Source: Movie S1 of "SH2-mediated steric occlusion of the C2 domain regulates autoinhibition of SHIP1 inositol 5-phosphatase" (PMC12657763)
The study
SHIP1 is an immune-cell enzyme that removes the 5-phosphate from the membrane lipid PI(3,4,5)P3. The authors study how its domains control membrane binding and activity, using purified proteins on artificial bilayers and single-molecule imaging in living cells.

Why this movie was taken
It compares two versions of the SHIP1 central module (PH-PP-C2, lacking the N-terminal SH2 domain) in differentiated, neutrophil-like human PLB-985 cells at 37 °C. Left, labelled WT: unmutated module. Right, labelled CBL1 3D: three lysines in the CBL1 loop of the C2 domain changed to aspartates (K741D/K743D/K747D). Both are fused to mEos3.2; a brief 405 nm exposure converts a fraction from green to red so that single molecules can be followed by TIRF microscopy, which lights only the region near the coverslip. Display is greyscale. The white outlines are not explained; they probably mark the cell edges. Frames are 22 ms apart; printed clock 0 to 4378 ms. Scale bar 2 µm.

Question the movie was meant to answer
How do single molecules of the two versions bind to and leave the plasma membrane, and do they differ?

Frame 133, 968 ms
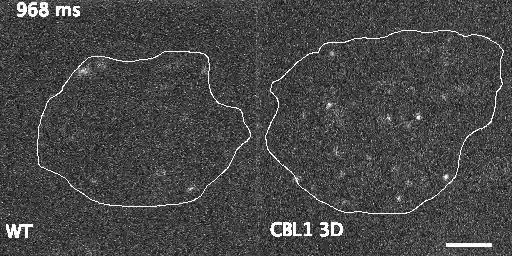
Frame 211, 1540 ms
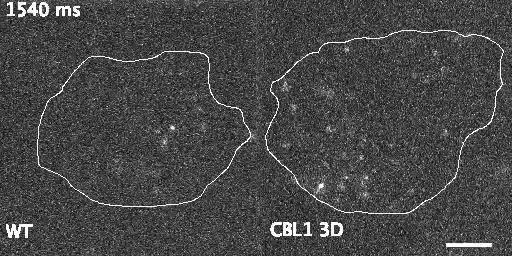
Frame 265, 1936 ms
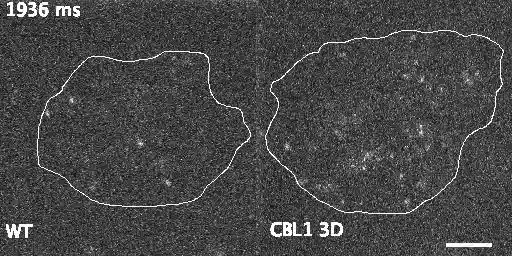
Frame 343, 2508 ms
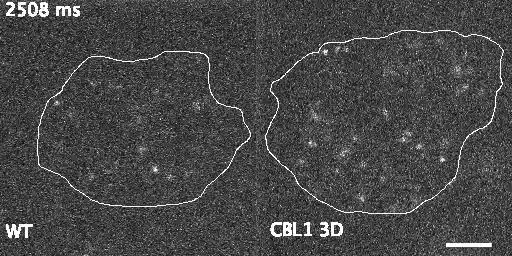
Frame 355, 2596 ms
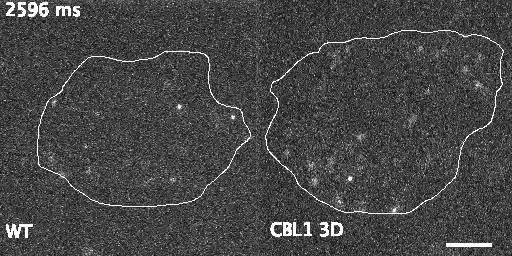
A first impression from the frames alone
Sharp, still WT molecules land in the same small zone again and again, with empty gaps of hundreds of milliseconds. Seen: sharp WT spots lie within roughly half a micrometre of each other at 880 ms, 1078–1144 ms, 2112–2266 ms (the stillest long WT stay), 3718 ms and 4246 ms. The zone is empty in many views between. The notes treat these as separate events and do not link them by place. Established: mEos markers stay visible for only about 0.4 s in this cell line, so one molecule cannot explain the whole span. Inference: a lasting site (scaffold, adhesion, membrane fold or slow protein complex) may repeatedly catch modules and hold them still. The zone was noticed afterwards, so chance is not excluded.

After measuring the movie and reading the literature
Repeated landings in one zone match chance
In one cell, five bright SHIP1 fragments landed near one another over about 3.4 seconds, but at separate positions, and randomly scattered landings produce an equally crowded patch so often that no special docking site is shown.

SHIP1's central module normally touches the plasma membrane for about a tenth of a second. A patch that repeatedly caught different molecules and held them would suggest a docking structure. The first reader proposed one in the upper left of the WT cell. The deciding experiments, more cells and a marker for membrane structures, cannot be run: there is one 4.4 s recording of one WT cell.

The spots are real. After removing repeated file frames, 200 distinct images remain, and 5 of 5 named events are sharp single-spot tracks. Only two last four or more frames, and the longest wanders about 4 px.

They do not share one point. Mean positions lie 3.7 to 11.9 px apart, beyond the 0.8-1.6 px scatter within the two longest tracks. The half-micrometre estimate also depends on a printed bar that looks wrong: it implies spots 67 nm in sigma, smaller than light microscopy allows. Figure 4F and Movie S2 suggest about 107-111 nm per pixel, so the events probably lie 0.4 to 1.3 um apart. This is inference.

The deciding question is chance. Five of 105 sharp tracks lie within 9 px of the zone centre, where the average is 1.16. Taken alone this looks striking, but the place was chosen afterwards. Randomly scattered landings gave an equally crowded circle in 99% of trials. When the zone was given its best centre, over 20 track selections and four radii, random scatter matched it in 18-100% of trials. Long stays, the core of the claim, do not concentrate there.

Two results limit this. At a radius of 7.5 px the zone is the cell's fullest circle for sharp tracks. More importantly, the test is weak for a broad patch: five landings spread as widely as these would be noticed in only 17% of trials. A compact site would be noticed in 94-100% by the closest-range count. So a point-like trap is unlikely, while a faint preference about 1 um wide is neither shown nor excluded.

The paper plots only average dwell times and calls localisation uniform; Figures 4-6, S7 and the supplement text contain no map of landing positions. The laboratory's 2023 paper noted 1-2% of molecules outside the simple decay and suggested invaginations or undefined assemblies. That is the nearest idea, without a test of repeated capture.

Seen: five events near one another. Untested: any cause. My conclusion is that chance is sufficient and a recurrent site is not established.

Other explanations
(1) Broad patch, about 1 um, of higher affinity or closer coverslip contact: about 13%. For: items (b) and (c) above, and real non-uniformity among dimmer and longer tracks. Against: corrected for choosing the place, never beyond chance; other places are fuller, for example near (172,64) with 11 tracks against 7 at SNR above 12.

(2) One compact trapping site: about 3%. For: the 2112 ms stay lasts 154-176 ms, above the roughly 0.1 s mean in Fig. 4G. Against: separate positions; injected compact sites are detected.

(3) One blinking mEos molecule: about 1%. Against: separate positions and dark gaps of about 0.2-1.5 s (inference).

(4) Camera or display artefact: about 1%. Against: positions differ; 0 sharp events at the same coordinates in the mutant panel; pixel noise nearly uncorrelated.

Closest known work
PMC10448276 (Waddell et al. 2023; opened, passages read). Same: laboratory, construct, cell type. It reports that 1-2% of mEos-SHIP1(PH-PP-C2) molecules do not fit the single exponential and suggests confinement in membrane invaginations or undefined assemblies. Differs: the passages read do not test whether different molecules return to one place. What would be left as new is such a recurrence, and this movie does not establish it.

PMC12657763 (source paper, opened): dwell times only for the cells.

PMC4161299 and PMC3542079 (PTEN single-molecule shuttling and binding states): listing only, not opened.

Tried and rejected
Not runnable: more cells, marker channel, second recording.

Link by place: scan at five radii with the zone centre fixed, then re-centred over 20 selections and 4 radii; no selection passes.

Earlier overstatement withdrawn: 'the zone is not the fullest' holds at some radii only; at 7.5 px it is the fullest for sharp tracks. 'Detected in 94-100%' applies only to compact sites.

Clustering of tracks of 4 or more frames is significant and survives removal of five dim persistent places (p 0.002 within 5 px), but the sharp ones among them give 0 pairs within 5 px and the zone is never their crowded place. In the mutant cell, sharp tracks were not clearly clustered beyond smooth density (p 0.11-0.57), though still sharp ones were within 12 px (p 0.007).

Fragmented tracks: gap closing over two missed frames leaves the zone result unchanged.

One persistent-spot fit (52,109) slid onto the outline and was discarded.

Bleaching: sharp-event counts per 1.1 s are 25, 33, 32, 26; mean intensity is flat.

